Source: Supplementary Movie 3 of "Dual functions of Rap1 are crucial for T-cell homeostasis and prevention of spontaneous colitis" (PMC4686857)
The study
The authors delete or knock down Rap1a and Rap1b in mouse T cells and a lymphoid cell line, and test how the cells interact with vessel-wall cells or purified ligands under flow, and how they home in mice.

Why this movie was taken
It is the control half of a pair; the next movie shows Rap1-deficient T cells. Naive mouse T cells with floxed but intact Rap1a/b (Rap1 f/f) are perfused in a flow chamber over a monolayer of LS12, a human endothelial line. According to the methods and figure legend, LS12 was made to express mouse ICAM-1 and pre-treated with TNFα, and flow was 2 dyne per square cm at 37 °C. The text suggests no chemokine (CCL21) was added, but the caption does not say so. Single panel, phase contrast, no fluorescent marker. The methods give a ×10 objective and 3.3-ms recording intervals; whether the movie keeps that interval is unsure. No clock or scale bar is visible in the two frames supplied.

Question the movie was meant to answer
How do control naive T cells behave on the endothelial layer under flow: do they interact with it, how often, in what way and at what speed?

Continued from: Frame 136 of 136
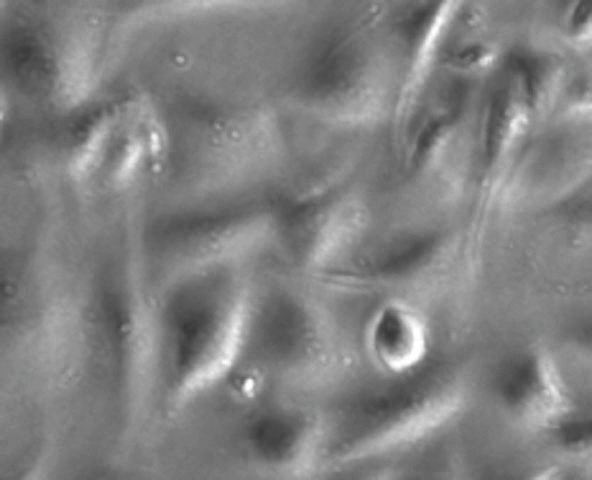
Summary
In this model vessel wall, drag sweeps naive T cells over activated endothelium, and short-lived bonds, probably L-selectin's, occasionally catch one. Most T cells pass as long, blurred streaks and form no visible hold. The first roller's capture is seen directly: it travels near the wall at about five of its own diameters per frame until frame 7, brakes on an endothelial ridge by frames 8–9, then rolls at about one diameter per frame and is gone by frame 23. A parallel cell crosses at the earlier pace without slowing. None was seen caught over frames 23–90. A second roller enters, already slow, at frame 91. It breaks nearly free around frame 101, is caught again by frame 103, then creeps, slips and is re-caught several times (frames 104–127), leaving after frame 128. This stick-slip pattern suggests a few tethers that break and are replaced, without LFA-1 securing arrest on ICAM-1. The endothelium, including the large rounded cell, probably endothelial, stays in place. If frames are 33 ms apart, the movie lasts about 4.5 s and the second cell rolls for about 1.2 s; the interval is unconfirmed.

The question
The movie answers this partly. Control T cells do interact, by intermittent, jerky rolling without firm arrest (frames 8–22 and 91–128). Capture is uncommon: two convincing rollers, against at least 21 non-stopping passages in frames 43–93 alone, many probably beyond reach of the wall. The rollers average about 1.1 and 1.2 diameters per frame, roughly 190 and 215 µm/s if cells are 6 µm wide and frames 33 ms apart; the second ranges from about 40 to 460 µm/s step to step, and its fastest step may be untethered. Unbound cells cover about 5–15 diameters per frame. In the companion movie of Rap1-deficient cells, over what appears to be the same endothelial field with similarly fast streaks, at least eight cells roll, averaging about 0.1–0.9 diameter per frame. That fits other work in which Rap1-GDP restrains rolling through LOK and ERM phosphorylation [PMC7413538], but one pair of movies, with unknown cell density, cannot establish it. Relative slowing is clear; absolute speed, true frequency and the receptors are not. Two cells in one field cannot give a population rate.

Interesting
First, the second T cell was re-caught repeatedly after near-release (frames 103, 107, 110, 120, 123). Staying within microvillus reach may let rolling outlast individual bonds; in neutrophils on P-selectin, breaking of a single load-bearing tether gives a similar forward jump [PMC4928115]. I am fairly confident of the pauses, less so of full detachment. Faster imaging with L-selectin or LFA-1 blockade would test this.

Second, capture and speed changes cluster near raised endothelial cells (frames 7–9, 100–101, 117–123). Topography could alter drag, shelter or contact. Confidence is low from two paths, and braking on flatter endothelium (frames 103–110) shows shelter is not the whole story. Non-adhesive beads, many tracks and flat ligand surfaces would separate flow from adhesion.

Third, the bonds may not be L-selectin's alone. TNFα commonly induces VCAM-1 on endothelium, so α4 integrins could contribute, and catches at several sites might reflect patchy ligand. This is a guess; blocking α4 or VCAM-1, and mapping ligand by staining against catch sites, would test it.

